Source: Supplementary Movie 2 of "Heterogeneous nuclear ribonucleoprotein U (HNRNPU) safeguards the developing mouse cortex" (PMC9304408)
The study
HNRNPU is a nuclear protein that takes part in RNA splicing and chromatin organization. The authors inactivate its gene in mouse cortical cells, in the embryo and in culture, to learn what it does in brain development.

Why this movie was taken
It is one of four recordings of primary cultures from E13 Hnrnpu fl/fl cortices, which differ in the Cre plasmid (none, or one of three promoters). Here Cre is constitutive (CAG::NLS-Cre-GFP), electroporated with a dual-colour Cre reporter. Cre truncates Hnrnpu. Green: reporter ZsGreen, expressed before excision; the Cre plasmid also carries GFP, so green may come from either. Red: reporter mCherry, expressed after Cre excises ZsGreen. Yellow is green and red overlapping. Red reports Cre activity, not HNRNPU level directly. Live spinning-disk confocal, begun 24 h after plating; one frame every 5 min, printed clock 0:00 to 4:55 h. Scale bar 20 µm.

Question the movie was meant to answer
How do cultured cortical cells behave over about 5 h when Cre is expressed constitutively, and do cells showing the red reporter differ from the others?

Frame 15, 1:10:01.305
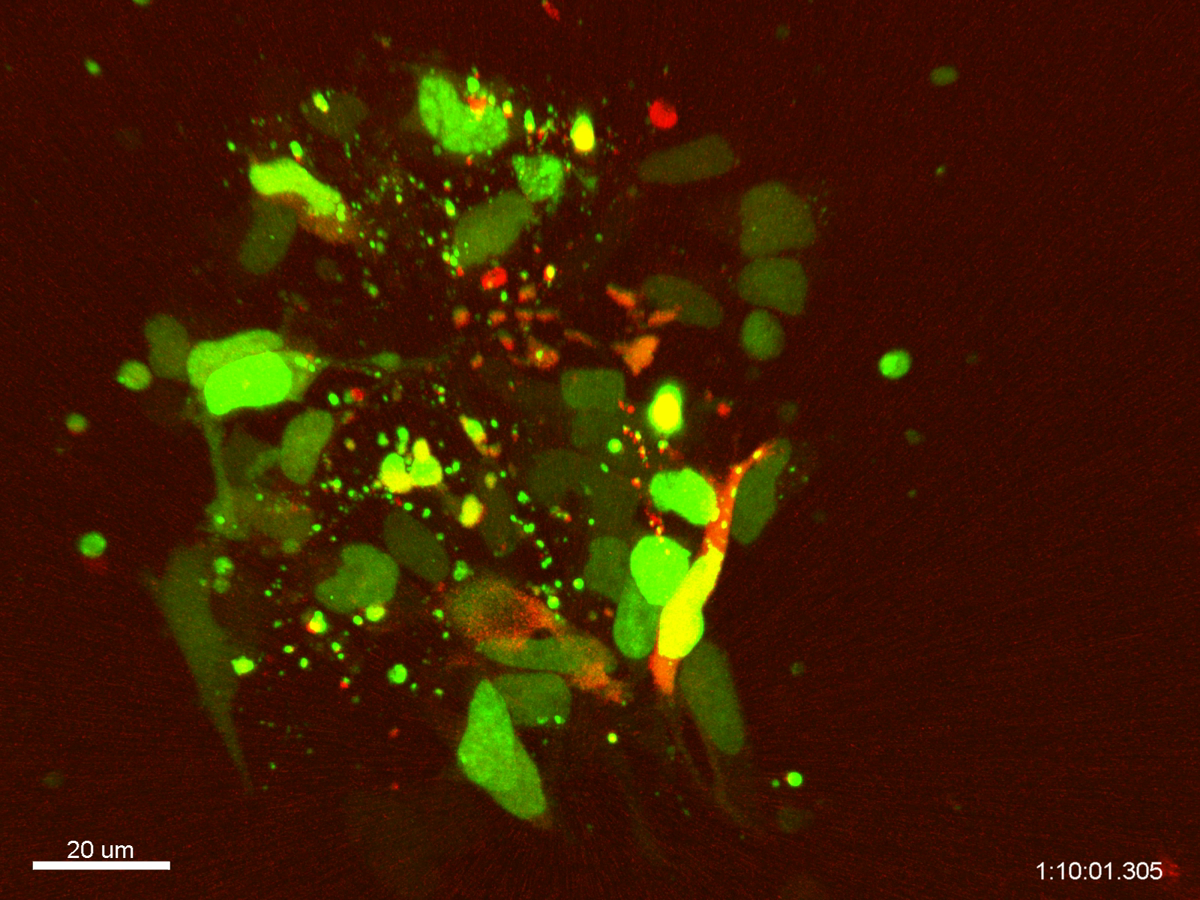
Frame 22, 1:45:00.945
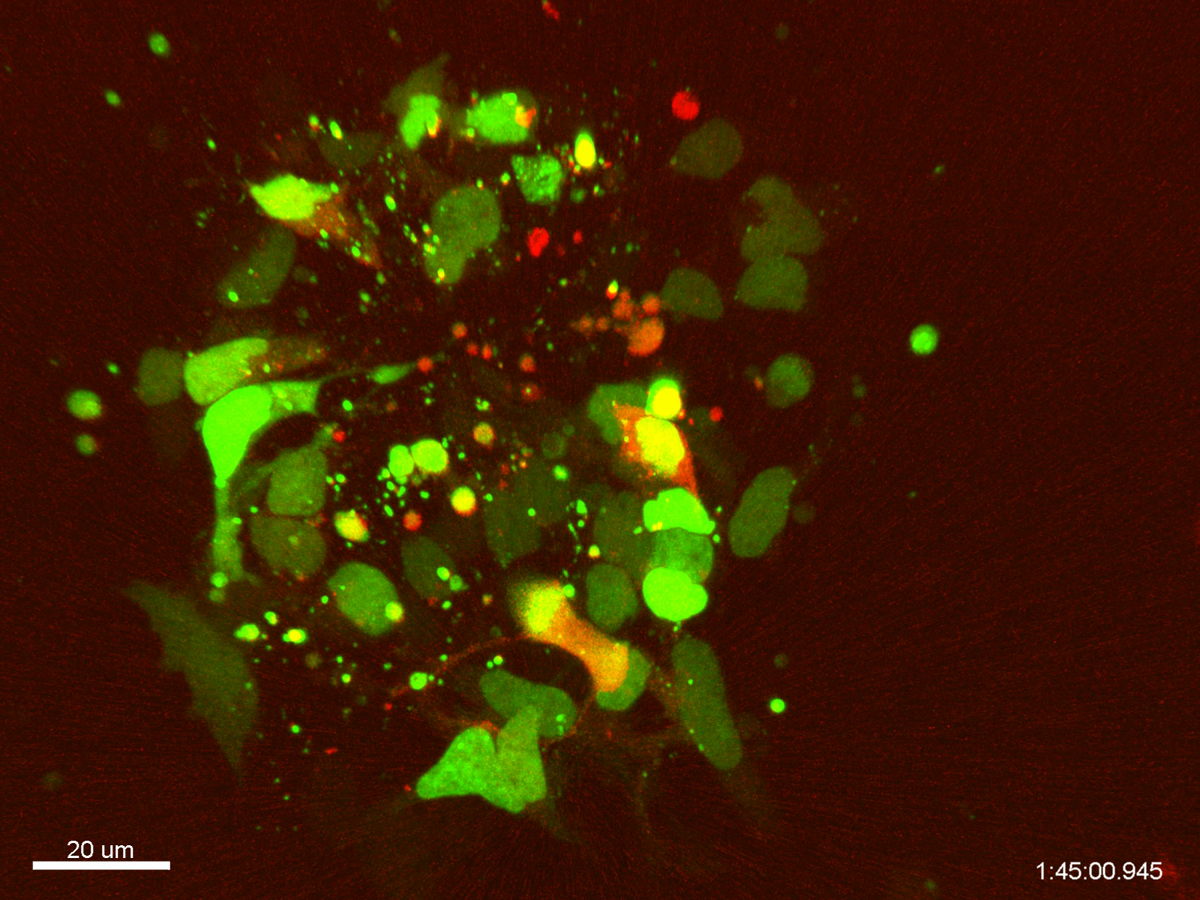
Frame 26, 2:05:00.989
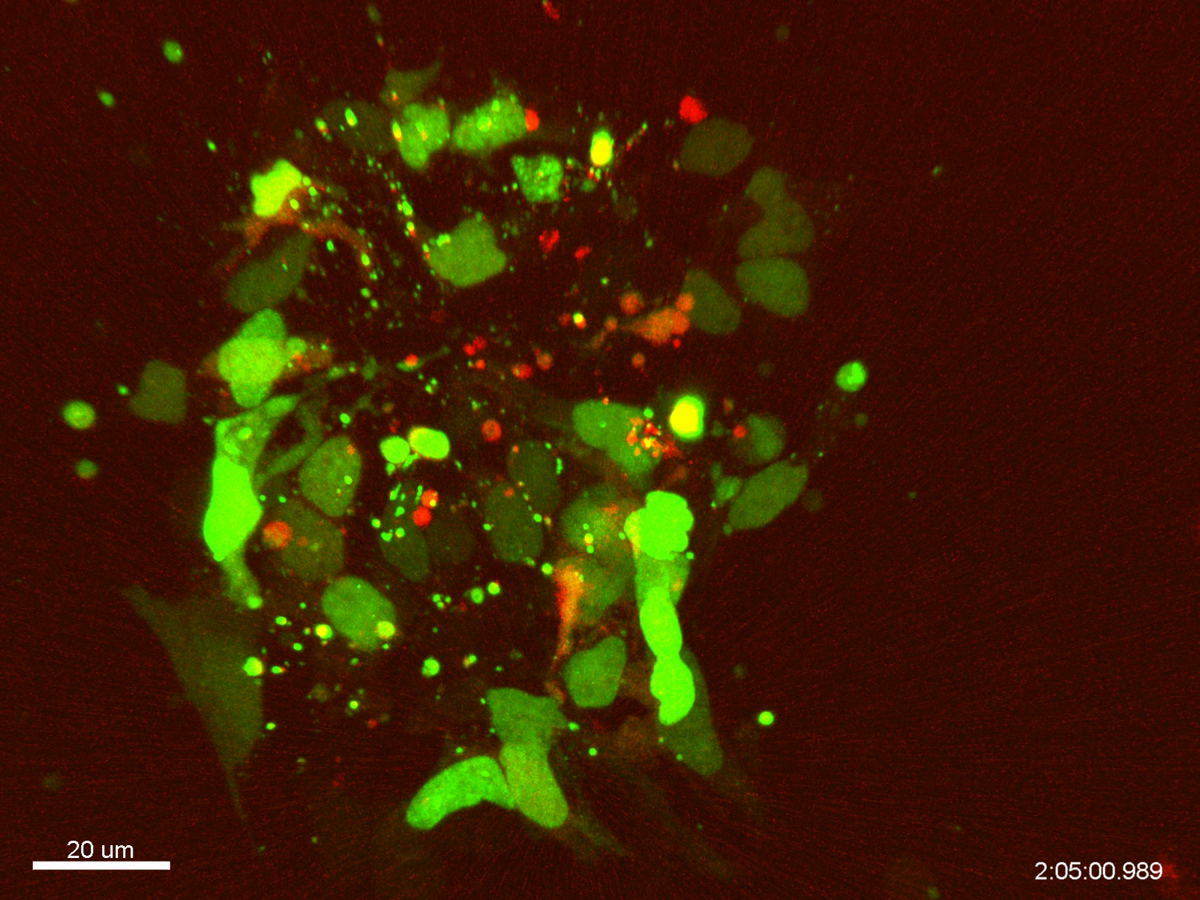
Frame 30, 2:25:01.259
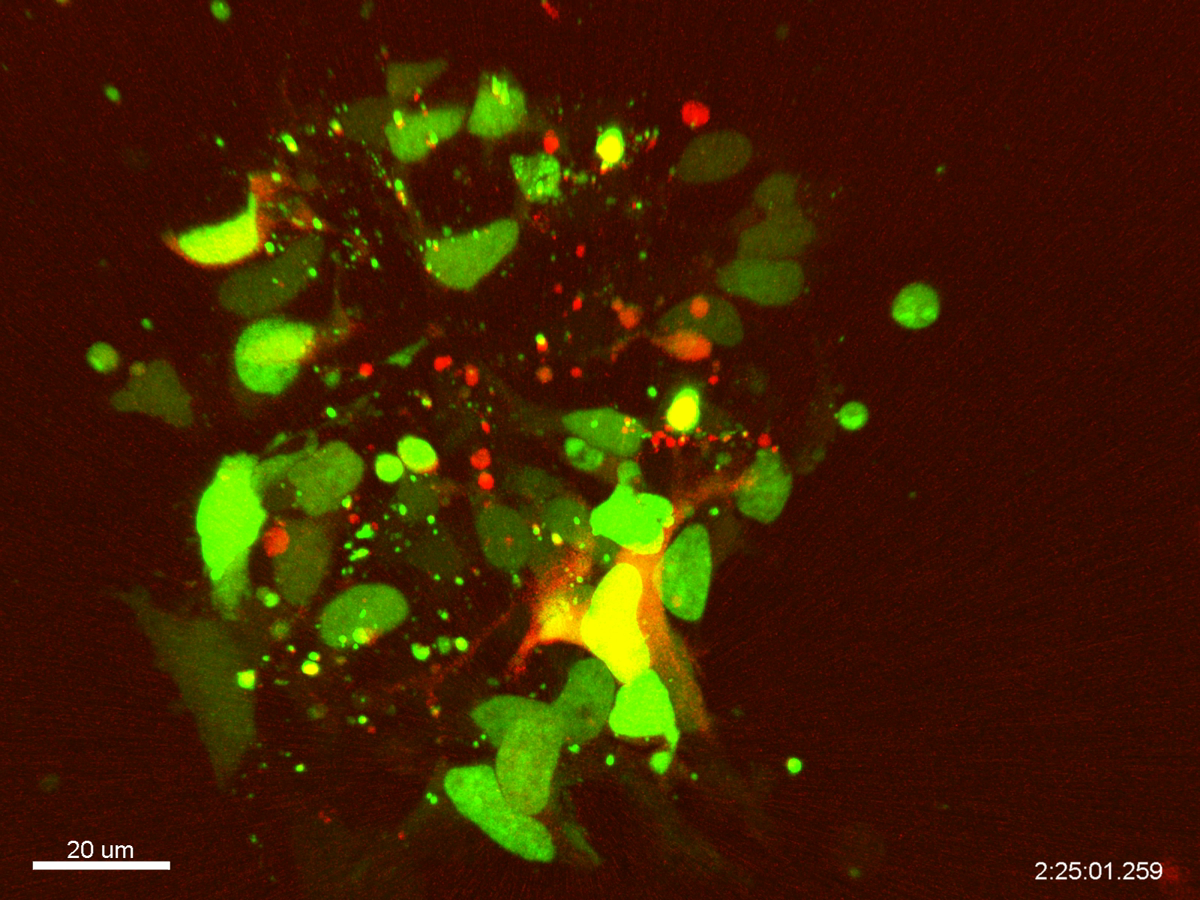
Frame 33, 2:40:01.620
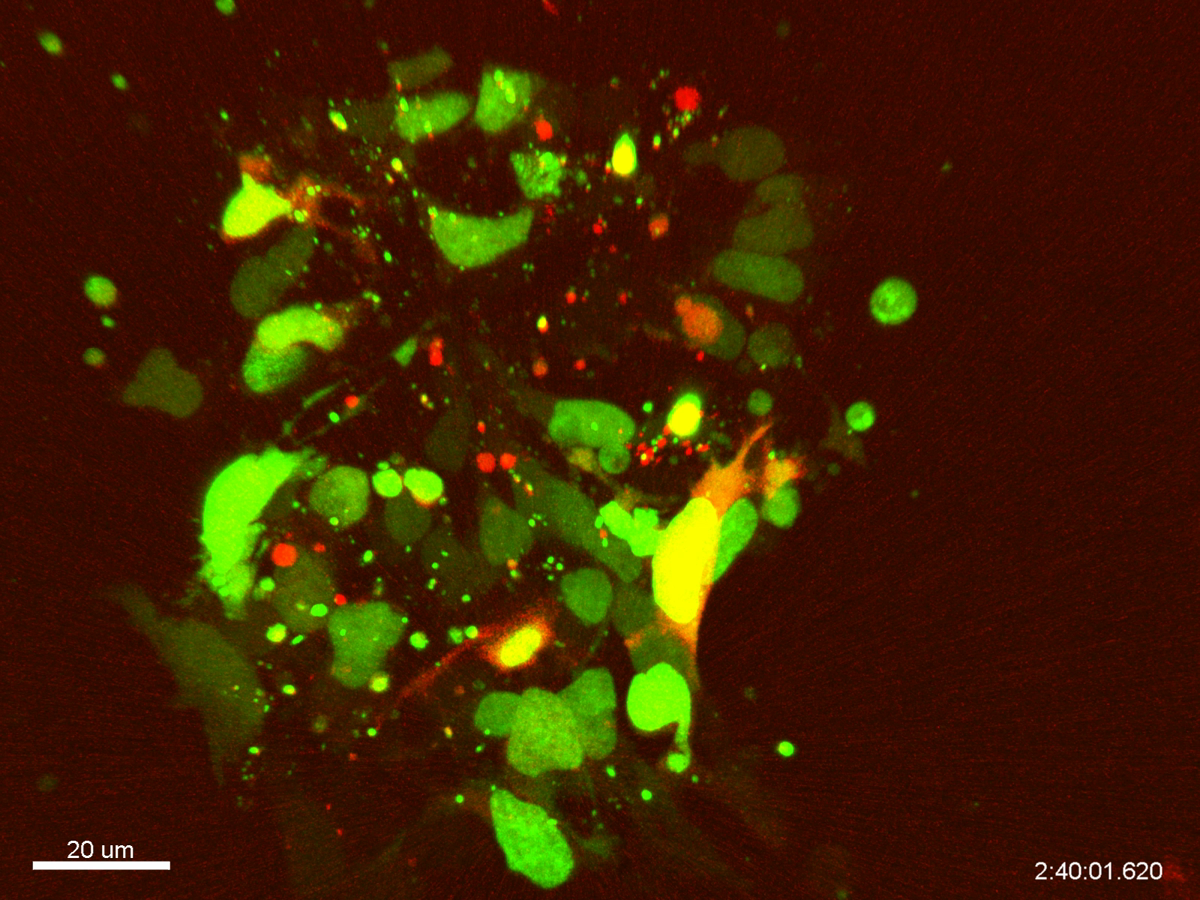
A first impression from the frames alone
Dead-cell fragments turn from double-positive to mCherry-only within about 20-30 minutes, a possible sign of engulfment and acidification. Seen: small round fragments near the first dead recombined cell are yellow to orange at 1:40-1:45, orange to red at 1:55, and clearly mCherry-only by 2:05-2:10. Two larger ZsGreen/GFP-rich spheres beside them keep their green signal to the end. mCherry-only dots become more common across the cluster after about 2:00, and a larger one by the left-hand cells persists. My notes said only that the fragments round up. Established: many green proteins lose fluorescence in acidic compartments, whereas mCherry resists acid. Inference: neighbouring cells may be engulfing the small fragments and acidifying them, while the larger spheres stay outside or unacidified. If so, the dual reporter doubles as a readout of corpse clearance by cells in a cortical culture. Leakage of green protein, faster green bleaching or substitution of one fragment for another in the plane are alternatives.

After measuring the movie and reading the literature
Dead-cell pieces lose green, keep red
Four small pieces of one dead mouse cortical cell lost their green signal within about 5-40 minutes while keeping their red, as expected if neighbouring cells swallowed and acidified them, although only one of the four was seen to reach a cell and swallowing itself was not tested.

The deciding tests come first because none could be run: no membrane, lysosome or pH label, no inhibitor, and no comparable yellow debris in the three other movies. The colour change is seen; engulfment and acidification are inferred.

A cell that has switched on the red reporter dies in the middle of this cluster about 45-85 min into the recording and breaks up. Four small round pieces, about 2.5-3 um wide, start yellow. All four lose green and keep red. In one, green falls from 229 to 87 in a single 5-min interval while red goes from 177 to 163 and then 188; another takes about 15 min for most of its loss. They switch at different times, while dim green cells and background stay steady, so bleaching and display scaling do not explain it. I picked these four by eye; blind tracking recovered two. Two larger spheres from the same corpse stay green, though saturated.

One of the four moves about 15 um in 10 min to a dim green cell, stops, and then loses most of its green (raw 246 to 102 in 15 min, background rising). That sequence is what engulfment and acidification would look like. The other three show no such contact. Green also reappears briefly on two pieces (one at f27, with a green speck; one at f54), and the dim outline may be only a nucleus.

The wider claim is not established. Red-only dots about double, but a loose blind count gave 22 losses against 24 gains. A strict one gave 11 against 4, of which 4 losses and 3 gains are dots crossing or leaving green objects. Debris of a second dead cell drifts redder, then partly back.

The reporter's ZsGreen belongs to a coral family that tolerates acid and lysosomes (also 22). The lost green is therefore more likely the GFP carried with Cre, which fails near pH 6; this was not measured. Persistent green dots need not be outside cells, and the reporter alone would be an unreliable clearance readout.

The paper reports the deaths, and Fig. 2D-E shows the debris, without comment on its colour. A purpose-built mCherry-eGFP corpse probe already works on this principle. I judge this, at about 65%, an ordinary corpse-clearance event seen by accident, in four fragments of one cell. Cre without GFP, bafilomycin and a membrane label would decide it.

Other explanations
1. Selective leakage or proteolysis of green protein without engulfment (about 17%). For: membrane rupture can be abrupt. Against: NLS-Cre-GFP (about 65 kDa) and tetrameric ZsGreen are larger than mCherry (about 27 kDa), so leakage should take mCherry first (established knowledge, inference).
2. Acidification or oxidation inside the fragment itself, unengulfed (about 12%). For: no host seen for 3 of 4 fragments. Against: asynchronous; spheres beside them stay green; D's loss follows contact.
3. Substitution, focus or overlap with green objects (about 5% for A-D; common for small dots). For: symmetric loose count; 4 of 11 strict losses and 3 of 4 gains are overlaps or separations; A and B cross at f25. Against: intermediate colours with red and size roughly conserved in C and D.
4. Bleaching or display scaling (about 1%). Against: stable background and dim green cells.
Who would engulf (progenitor, neuron or microglia) cannot be told.

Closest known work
Nearest opened: PMC11024195 (epHero; passages). Same: green lost and red kept in dead-cell material, used as an acidification readout. Differs: designed mCherry-eGFP fusion, microglia- and macrophage-like phagocytes, cytochalasin D and chloroquine controls. What is left as new: only the occurrence of the same colour change in 4 fragments of one corpse in an E13 cortical culture with an incidental Cre reporter.
Also opened in passages: PMC6032295 (pKa values, lysosome resistance); PMC9384993 (ZsGreen stability).
Abstract only: PMC7612538 (CharON, fly macrophages); PMC8085119 (blastomeres remove apoptotic neighbours); PMC6565622 (Knl1 deletion in mouse brain, p53 apoptosis and microglial phagocytosis).

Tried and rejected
Automated loss/gain counts as proof of a cluster-wide effect: rejected (22/24 loose; strict 11/4 but 4 losses and 3 gains are overlaps or separations). First blind script returned nothing, rewritten. D's co-movement with a host: oval segmentation fails at f24 and merges at f26 and from f30; usable distances 8.2 um (f20), 2.0, 4.5, 1.5, then 0.1 (f25) and 0 (f28). Movies 3 and 4 as no-Cre-GFP control: too few double-positive fragments. Searches for phagocytosis by neural progenitors gave no direct match, which does not show absence of such papers.

